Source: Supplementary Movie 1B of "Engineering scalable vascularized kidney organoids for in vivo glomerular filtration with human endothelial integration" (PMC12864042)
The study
The authors grow kidney organoids from human pluripotent stem cells in stirred bioreactors, let them fuse into a "nephron sheet", implant the sheet in a dorsal skinfold chamber on immunodeficient NSG mice, and examine it in the living, anaesthetised animal.

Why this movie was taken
6 to 11 days after implantation, mice received two dextrans intravenously: 3 kDa-FITC (small) and 500 kDa-Cy5 (large). The companion movie 1A is for the large dextran; this one is for the small. Hoechst, a nuclear dye, or WGA-AF647 was injected locally into the sheet beforehand; Fig. 6D of the same experiment used Hoechst. The frames show green, red and yellow, but the paper gives no colour key for the movie, so which colour is which label is unsure. Single panel: a 3D multiphoton rendering in a box. Methods state stacks 5–7 µm apart in z, acquired every 30 s; the printed clock runs from 0:00 to about 6:53. Scale bar 20 µm.

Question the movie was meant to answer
Where is the small dextran in the implanted tissue, and does its distribution change over time?

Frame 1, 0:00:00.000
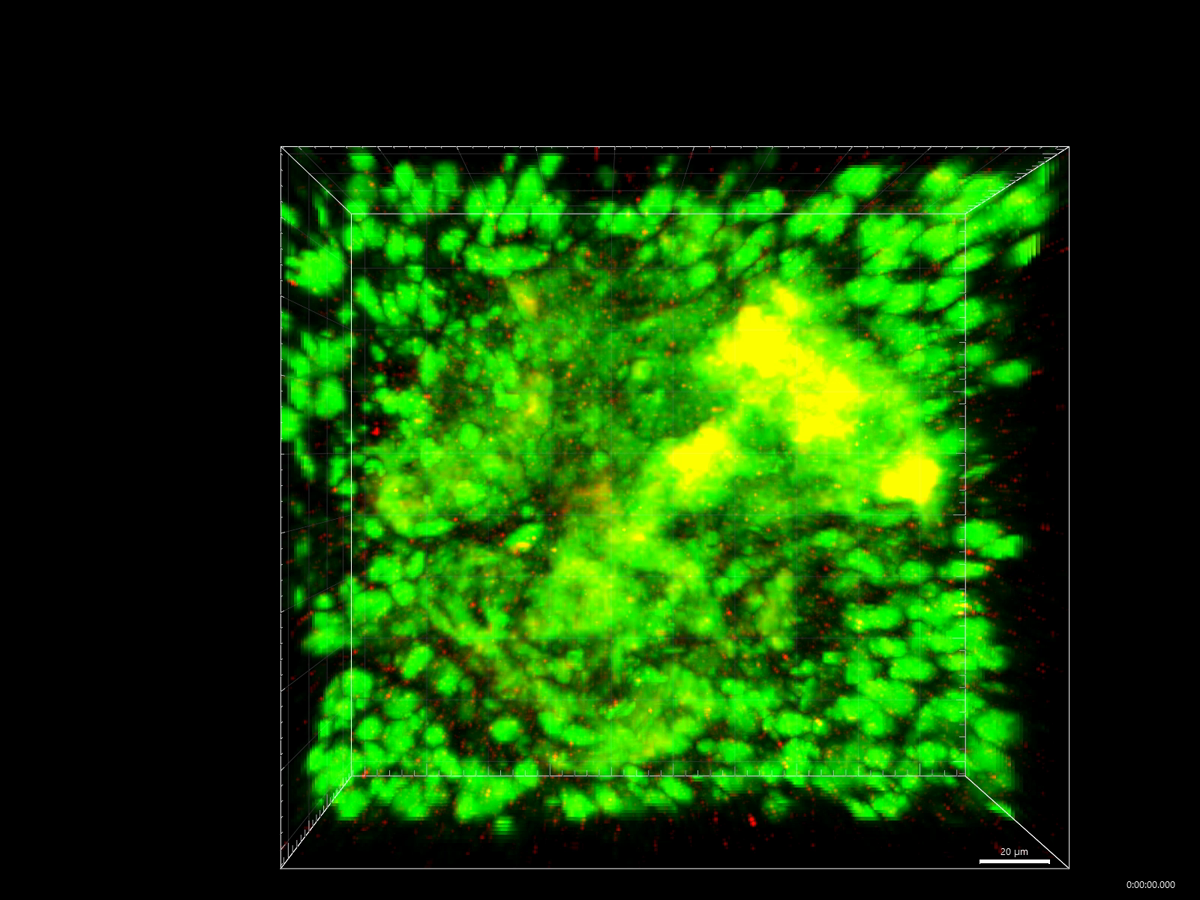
The implant is human kidney organoid tissue, with nephron-like epithelium and stromal cells, kept alive in a mouse skinfold and dependent on host vessels for perfusion. In a mature kidney a 5 kDa dextran passes completely through the glomerular filter while a 150 kDa dextran stays in plasma (PMC8988037), and tubule cells reclaim some small dextran, as seen with 10 kDa dextran in stem-cell-derived implants examined after 11 weeks (PMC5918196). Small tracer can also leak from immature capillaries, so its presence in tissue would show delivery, not filtration by itself.

Two signals are present. The companion movie of the large dextran shows the second of them alone, so it is probably 500 kDa-Cy5 (WGA-AF647, if used here, would share that channel). The first, found only in this movie, is then the 3 kDa-FITC channel. Its densely packed oval bodies, roughly 10 µm long, fit nuclei, so Hoechst spilling into this channel probably adds to any dextran. It also forms a diffuse haze around a central structure. The Cy5 signal saturates in several central patches, all lying inside a wider FITC-bright zone. Small dextran spreading further than large would look like this, but so would a brighter display or added Hoechst. No lumen, glomerulus or vessel is clearly defined, and the fine puncta may be detector noise.

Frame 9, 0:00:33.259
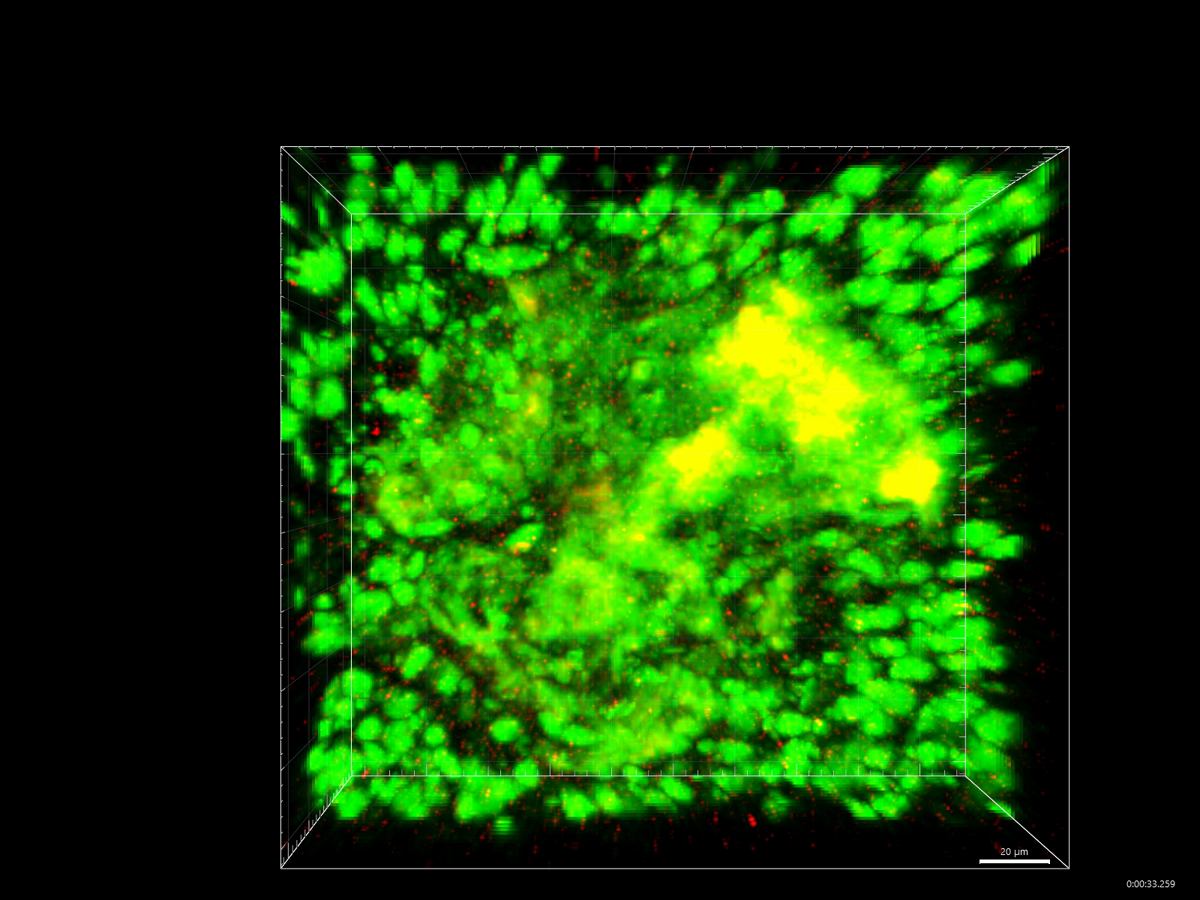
The graft shows no change over these 33 s: the nuclei hold their positions, the central patches keep their outlines and brightness, and even individual fine puncta match one for one, including those in the dark space beyond the cells. In a living animal, breathing, drift and detector noise alone should alter something between two separate stacks, so this is almost certainly one volume shown repeatedly. The clock advances in roughly 4 s steps while stacks are stated to be 30 s apart, which fits that reading.

The stillness therefore says nothing about whether either dextran is held in cells, enclosed, exchanged or at steady state, and it does not identify the puncta. This interval gives no evidence of tracer arrival, filtration or clearance, and does not rule them out.

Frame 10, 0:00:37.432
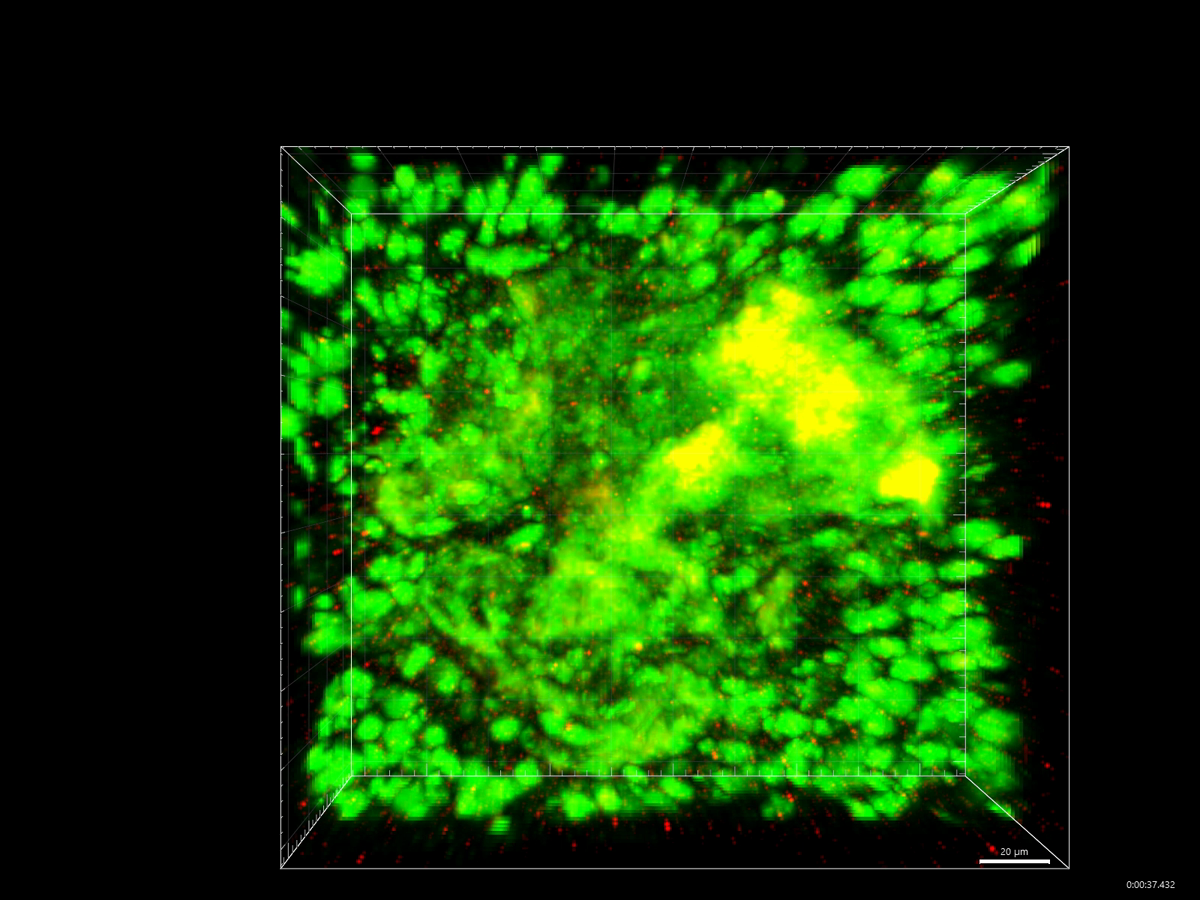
The tissue framework holds still while the fine puncta are largely replaced in a single step, so this is the first newly acquired stack, about 37 s into the movie: nuclei keep their places and shapes, but few spots among the cells can be matched between the two volumes. The spots also change in the dark space beyond the cells, with no shared direction, which fits detector noise better than endosomes or matrix-bound tracer; drifting particles remain possible.

The intense central patches, by contrast, persist in both volumes. Their Cy5 signal, probably large dextran, is therefore retained or replenished, as expected for plasma in a slow or closed space, leaked material or cellular uptake, though dead cells, autofluorescence or bleed-through would persist too. All the patches dim together by about 4 to 7%, including the compact one at the edge, while the FITC channel barely changes. A loss shared by all pools at once fits photobleaching or a fluctuation in detection better than drainage from one compartment. Neither filtration nor tracer movement is shown.

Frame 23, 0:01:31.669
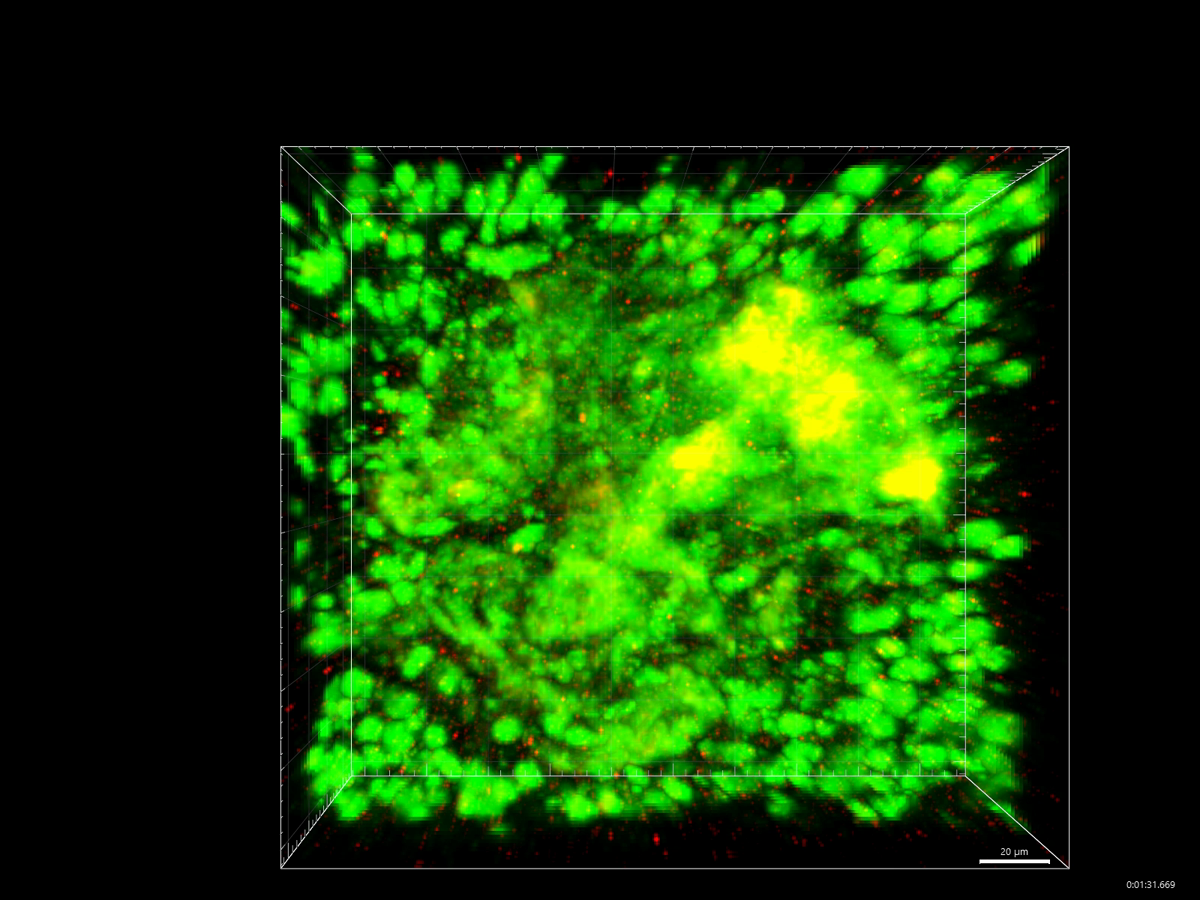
The graft keeps most of its bright central Cy5 signal while losing a little of the most intense part, again in one step, at a new volume about 33 s after the last; until then the same volume repeats. The saturated cores of the large patch and the smaller one beside it shrink clearly, while the compact patch at the edge of the mass dims only slightly. If this is large dextran, slow washout from some pools and retention in another would fit, but photobleaching is equally plausible, because the edge patch is far enough into saturation to hide part of its own loss.

A few nucleus-sized bodies below the edge patch begin to stand out in the Cy5 channel while neighbouring nuclei do not. Damaged cells taking up material, or light-driven conversion of Hoechst, which can push its emission into the green and even red (PMC6392149), could do this.

The fine puncta are again mostly replaced, which further favours noise over endosomes. No signal spreads outward from the patches or fills a new compartment.

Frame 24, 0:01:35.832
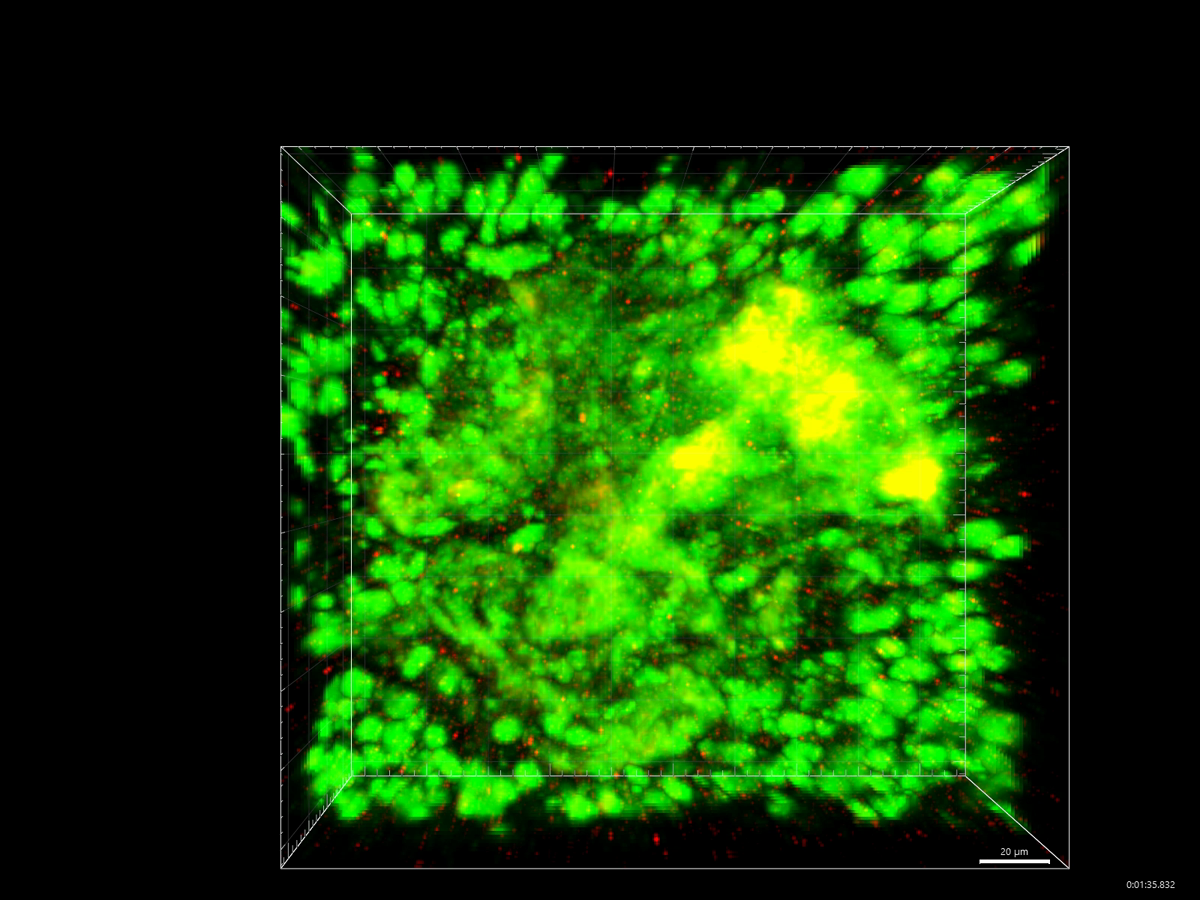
The graft shows no change over these 4 s: the nuclei, the saturated central patches and even single puncta, including those in the dark space beyond the cells, match one for one. Because the puncta were almost wholly replaced at each earlier new volume, this match means the same volume is probably being shown again, so the stillness says nothing about whether tracer is held, flowing or clearing in the living tissue.

The slight loss of the most intense central signal therefore still rests on just two steps between volumes, too few to separate washout of dextran from photobleaching or a small shift in depth. Later volumes could help: continued loss from the larger patches while the compact edge patch holds steady would favour pools that differ in how they retain their contents, although saturation in the edge patch could hide a similar decline.

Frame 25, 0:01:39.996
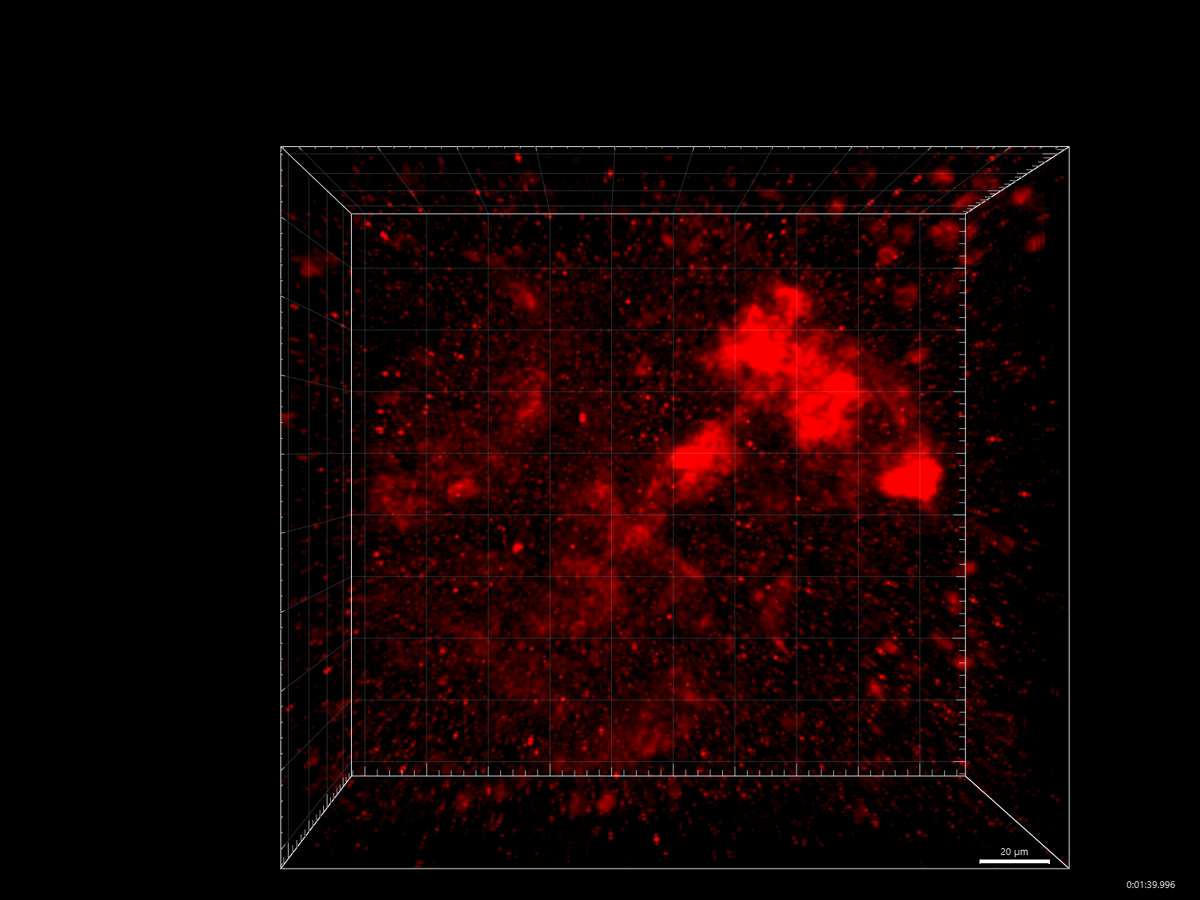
The cells have not lost their nuclei. The whole FITC-channel signal vanishes everywhere within one 4 s step, while the other signal keeps the same patches and even the same spots in the dark space, so that channel was most likely switched off for display and the volume is unchanged. What remains matches the companion movie of the large dextran at this time, so this frame probably shows where the 500 kDa-Cy5 is, not the small dextran.

Seen alone, the Cy5 signal is concentrated in the central structure: the large irregular patch, the smaller one beside it and the compact edge patch, with a faint trail continuing from the smaller patch deeper into the mass. Large dextran held this locally could be plasma in dilated or sluggish vessels, pooled leakage, or uptake by cells; no vessel wall or flow is resolved. Most surrounding nuclei leave little trace, which argues against uniform bleed-through from the nuclear signal. A few faint bodies of nuclear size remain at the periphery; dextran of this size should not enter an intact nucleus, so damaged cells, autofluorescence or altered Hoechst are likelier.

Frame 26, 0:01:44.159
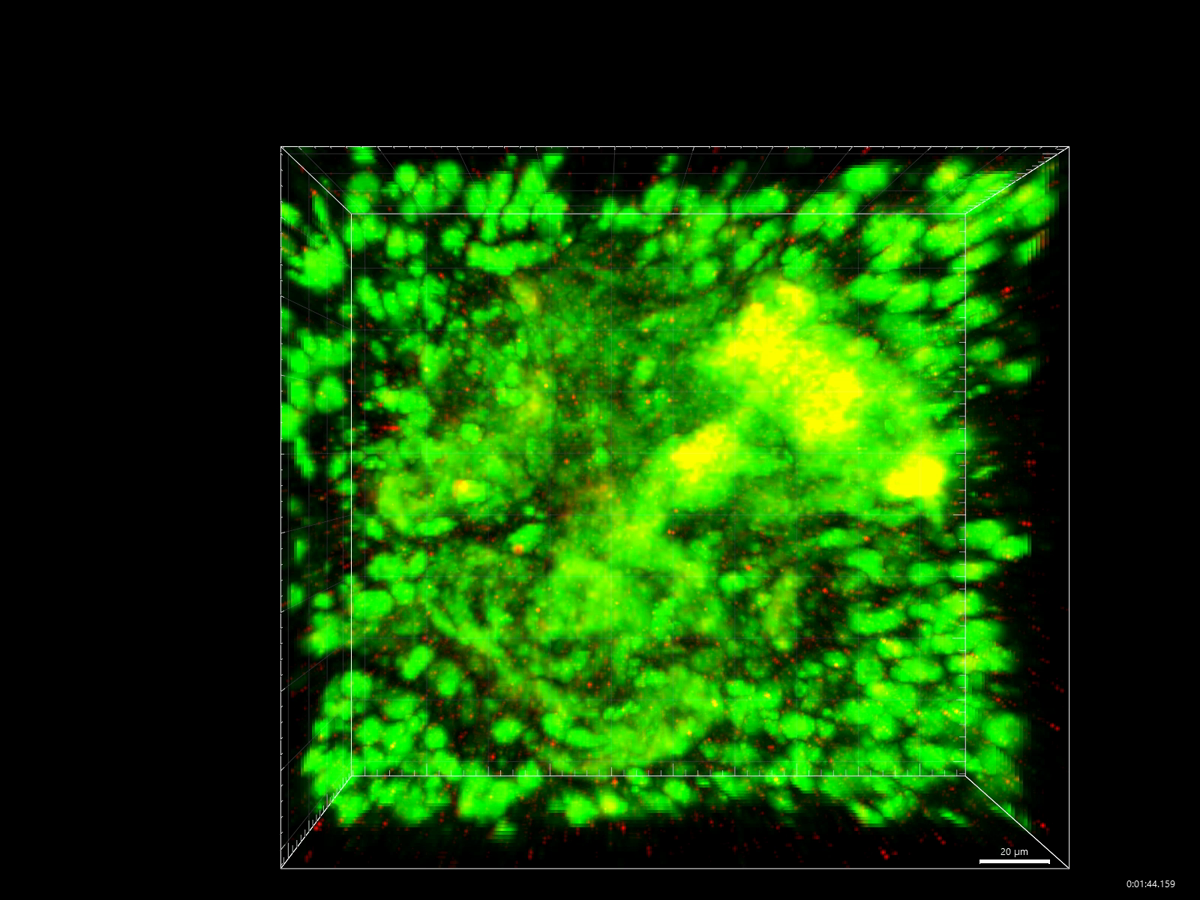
The nuclei return in their former places all around the central structure, so their disappearance was a display change, as suspected, and the cells stayed put. The puncta are almost all replaced, so this is also a new volume, about 33 s after the last and in step with the stated stack interval.

The large, small and edge patches keep their places and lose only about 1% of their mean Cy5 signal, less than at the earlier steps. This fits retained material and gives no sign of continuing rapid washout. The tissue begins to spread very slightly outward from the side away from the edge patch, by under 1%.

With both signals visible, the patches and their trail lie within a wider diffuse haze of the FITC channel that is not nucleus-shaped. This haze is the best candidate for small dextran outside the places that hold the large one, in interstitium, lumen or cells, although out-of-focus Hoechst or autofluorescence could produce it. Several faint peripheral bodies in the Cy5 channel coincide with bright nuclei. No new compartment fills.

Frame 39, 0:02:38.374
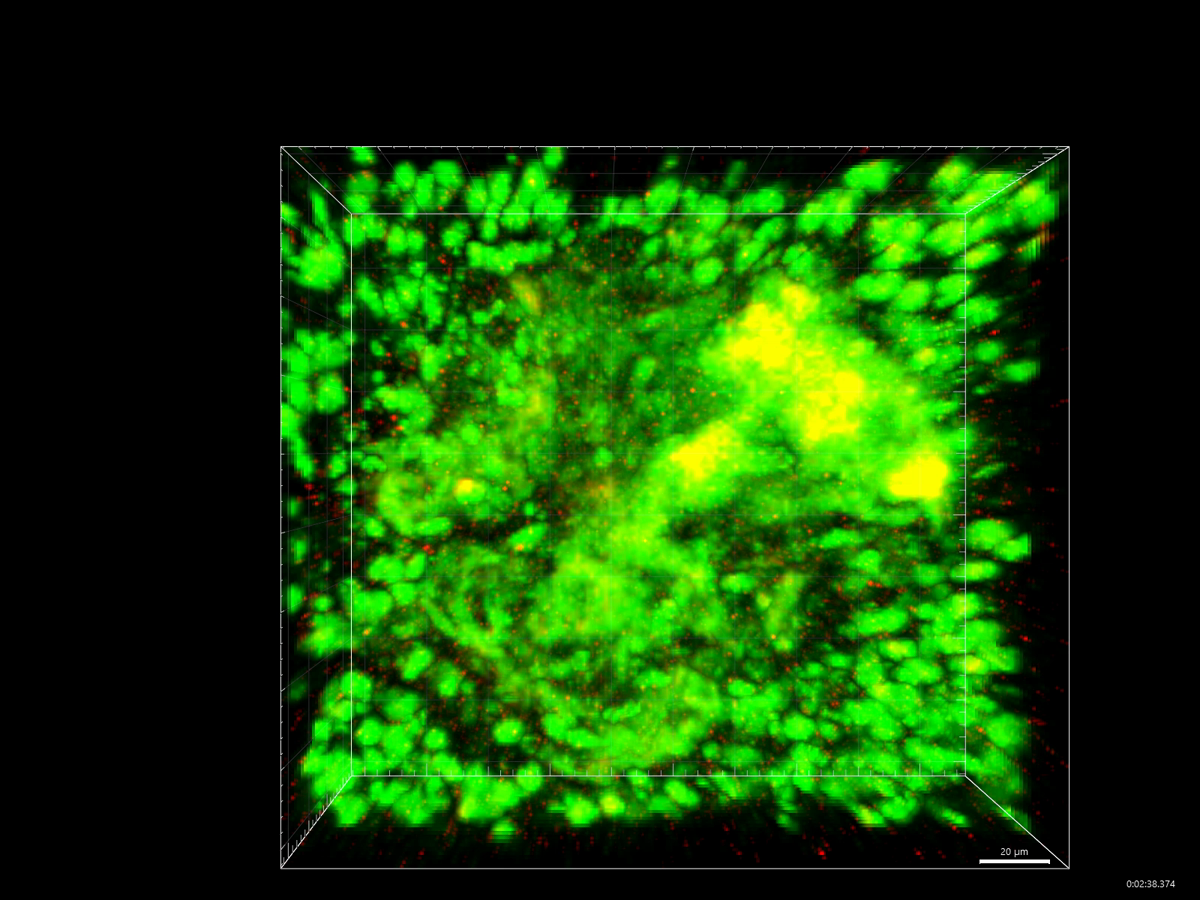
The graft still holds its Cy5-channel signal in the same central pools, now with almost no further loss, while the tissue shifts slightly at one new volume. Most nuclei keep their neighbours and spread a little further apart in all directions, about 0.5%, and the curved streaks in the diffuse tissue opposite are redrawn. Such proportionate change, without migration, fits tissue moving toward the viewer in this perspective view, or slight swelling, better than cell movement.

A small compact Cy5 spot far from the large patch has become one of the brightest isolated features, beside a FITC-bright body that looks unchanged. It persists from volume to volume, unlike the surrounding puncta, so it is real material, perhaps an endocytic cluster, debris or an autofluorescent cell.

Several peripheral nuclei also carry more Cy5-channel signal than before while most neighbours do not, so the change belongs to particular cells and not to the detector as a whole. No tracer front or newly filled lumen appears.

